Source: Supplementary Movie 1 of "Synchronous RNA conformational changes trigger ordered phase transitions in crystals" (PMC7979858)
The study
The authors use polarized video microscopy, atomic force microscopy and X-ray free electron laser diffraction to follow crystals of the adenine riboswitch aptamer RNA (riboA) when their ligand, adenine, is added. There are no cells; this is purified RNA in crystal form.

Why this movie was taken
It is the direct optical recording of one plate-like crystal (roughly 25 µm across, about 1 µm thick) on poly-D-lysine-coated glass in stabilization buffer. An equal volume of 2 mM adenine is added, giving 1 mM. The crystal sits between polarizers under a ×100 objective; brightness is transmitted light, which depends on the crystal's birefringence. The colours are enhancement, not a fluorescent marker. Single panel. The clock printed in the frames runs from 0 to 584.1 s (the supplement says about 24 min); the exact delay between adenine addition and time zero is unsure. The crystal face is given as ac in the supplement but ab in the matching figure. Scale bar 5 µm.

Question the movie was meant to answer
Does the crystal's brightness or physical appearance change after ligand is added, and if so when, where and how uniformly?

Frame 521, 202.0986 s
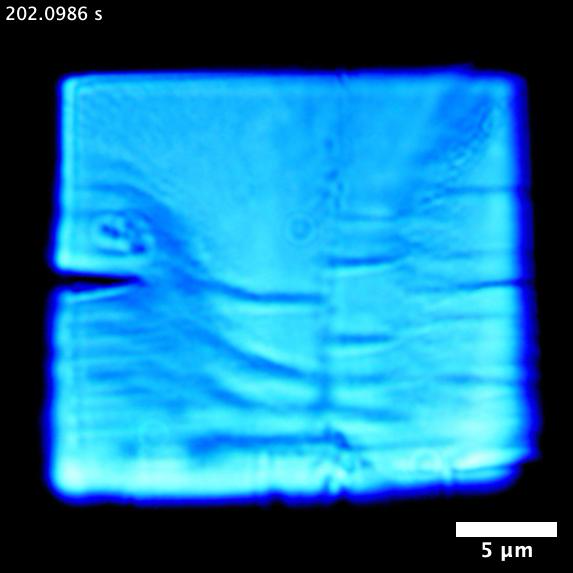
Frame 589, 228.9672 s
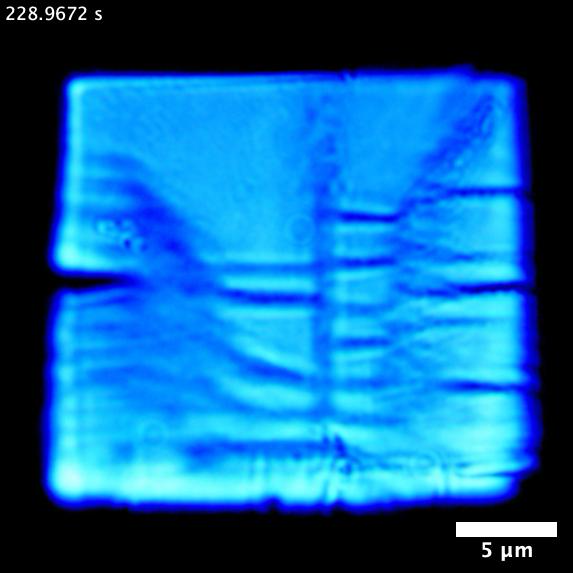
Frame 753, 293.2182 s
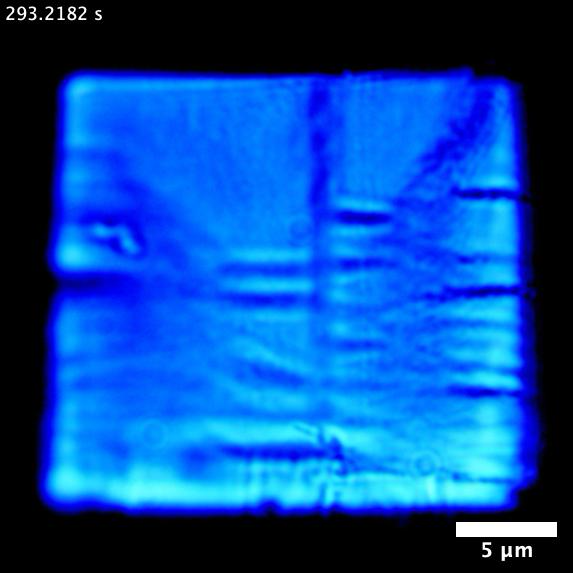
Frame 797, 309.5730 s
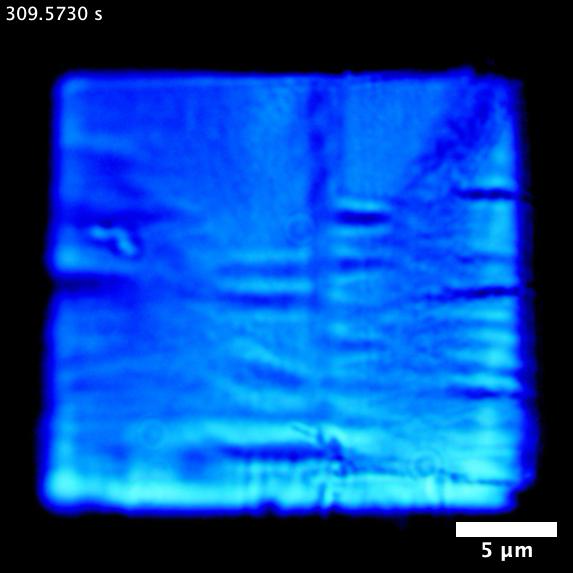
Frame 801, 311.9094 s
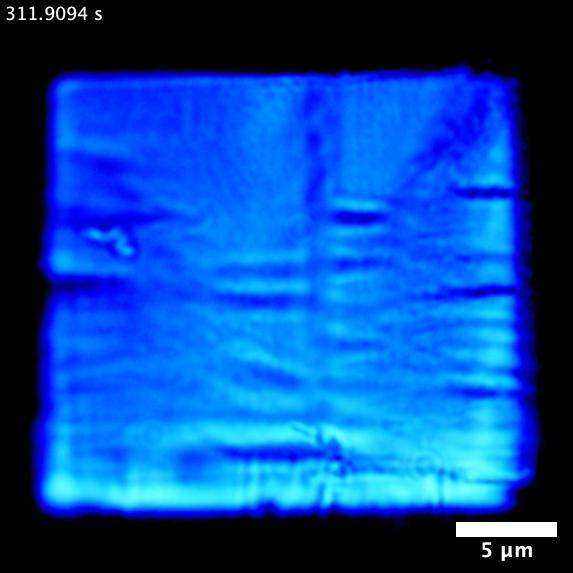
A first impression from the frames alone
A funnel-shaped smooth sector resembling a growth-sector pattern resists banding. Seen: bands fill the left, right and lower parts, but a region widening toward the top edge stays smooth and bright longest. It is bounded by oblique dark zones on both sides, one running from the upper-right corner inward. Faint mottling already lies near that corner in the first frame. The notes discuss the seam but not this whole funnel. Established knowledge: crystals can contain sectors grown on different faces, meeting along lines from corners toward the seed. Inference: inherited sectors with different packing perfection or strain may switch at different times. Shear zones spreading from the crack tip and corner are an alternative.

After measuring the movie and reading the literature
Synchrony was measured in crystal's calmest patch
In the one RNA crystal filmed, a funnel-shaped upper patch with fixed borders stays smooth after ligand is added while the rest bands and tears, and the small square used in the paper to show that the crystal switches in unison lies in that patch.

First the limits. This is one crystal, in enhanced nonlinear colours. The tests that would settle the cause (slow-axis map, topography or adhesion map before ligand, and several crystals) cannot be run here. The left border has no visible forerunner, which counts against a simple inherited sector.

What is seen: a riboA plate given adenine does not change as one sheet. Two oblique dark zones and a vertical seam divide it, and between the zones an upper funnel stays smooth while the rest bands and cracks. The left border is in place by 150 s and stays put for more than a minute while the neighbouring crack widens. The funnel is not the last part to switch: it drops at about 228 s with the rest, and the rims stay bright longer. What sets the left funnel apart is the lack of early darkening, 4% of its drop before 205 s against 66% in the left wedge.

Is it inherited? On the right, partly: before any change, streaks run parallel to the later corner band. Both zones point towards the top corners, but the left line is a long extrapolation, and stress at a pinned edge would do the same. Crack-tip spreading alone is unlikely, because the wedge darkens before the crack visibly opens.

The best-supported reading, inferred, is mechanical. The plate lengthens about 5% on coated glass; the funnel stretches about 2%, the lower crystal 5-6%.

The useful consequence concerns the source paper's synchrony figure, from one 4.5 um square. Fig. 1a and the best match of Movie 2 (r=0.89) put it in the left funnel (88% and 100% of its area). I recover 227.5 s and SD 2.5 s there. Of equal windows, 156 of 168 in the left funnel but 0 of 1123 outside have 90% of pixels within 5 s. Against overreading this: regional medians all lie at 223-229 s, and off the bands the right middle reaches 89%. The jump is crystal-wide; its published tightness describes an unbanded sector, and part of the spread elsewhere is moving bands. The authors themselves limit the number to the selected area.

The same group later reported region-dependent timing and starts at defects (PMC8248999), so unevenness is known. The fixed sector, and the square's place in it, I did not find in what I read.

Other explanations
1. Inherited growth sector, about 25%. AGAINST: no left trace beforehand; the left line to the corner is a 90 px extrapolation and its half-contrast border lower down (y 200-340) is steeper and would miss the corner; baseline roughness barely relates to half-time (rho 0.24, n=511 correlated blocks, opposite in sign to defects switching early). FOR: fixed left border; right streaks; right line reaches the top edge at x about 515 (corner about 522), left line at about 73. Stress at a pinned edge also predicts corner-linked lines, so they do not separate the two.
2. Shear zones spreading from crack tip and corner, about 15%. AGAINST: wedge darkening starts at about 110 s, before the crack mouth (about 133 s, itself affected by edge drift), and the border does not move as the crack opens. FOR: the wedge surrounds the crack; shared stress before visible cracking remains possible.
3. Uneven ligand arrival or thickness, about 4%. AGAINST: oblique interior border; T1 medians 223-229 s in all regions. Thickness was not measured.
4. Display, focus or drift artefact, about 1%. AGAINST: a fixed dust ring is stationary while structure changes locally.
For the timing contrast only: bands moving through pixels can mimic spread. On pixels without strong gradients the contrast shrinks: right middle 0.89 within 5 s, lower right 0.73, lower left 0.55, left funnel 0.96. So part of the spread is band motion, not late or early switching.

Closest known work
Nearest: PMC8248999 (opened by passages), same group and crystal type; seven ROIs per crystal; T1 varies by region in medium and large crystals; transitions start at defects. Same: nonuniform timing in larger riboA plates. Differs: crystals up to about 12 um, and 10 mM adenine in the passage on the small crystal. Left as new: a fixed-border unbanded sector, and the 2021 synchrony ROI lying in it.
PMC8256710 (opened by passages): waves from an edge defect, strain build-up, cracking.
PMC9424638 (opened by passages): photocaged adenine; waves; T1 differs by position; ROIs chosen away from edges and severe cracks; one edge-immobilised crystal was uniform. No funnel in passages read.
PMC10620135 (abstract only) and PMC7579669 (abstract only): strain-gradient and crack-tip transformation in other materials; analogous only.
PMC8202036, a related methods paper, could not be opened, so prior description there is not excluded. Searches for growth sectors gave nothing close.

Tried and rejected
- Baseline intensity or roughness as predictor of switching: none or weak and of the wrong sign.
- Left border before ligand: not found; the same test does find the right streaks.
- Dense optical flow: biased by static texture; replaced by template tracking, whose f1-f451 step gave no match and is ignored.
- Half-contrast tracking of the right border fails in several rows (pinned at 345); ridge fit used instead.
- Funnel as last bright region: rejected.
- ROI as the most uniform window: rejected. Over the T1 window it ranks in the lowest 5-6% by SD and 11-17% by IQR.
- Whole-crystal asynchrony of T1: not supported; regional medians agree within about 6 s, and much of the spread shrinks off the bands.

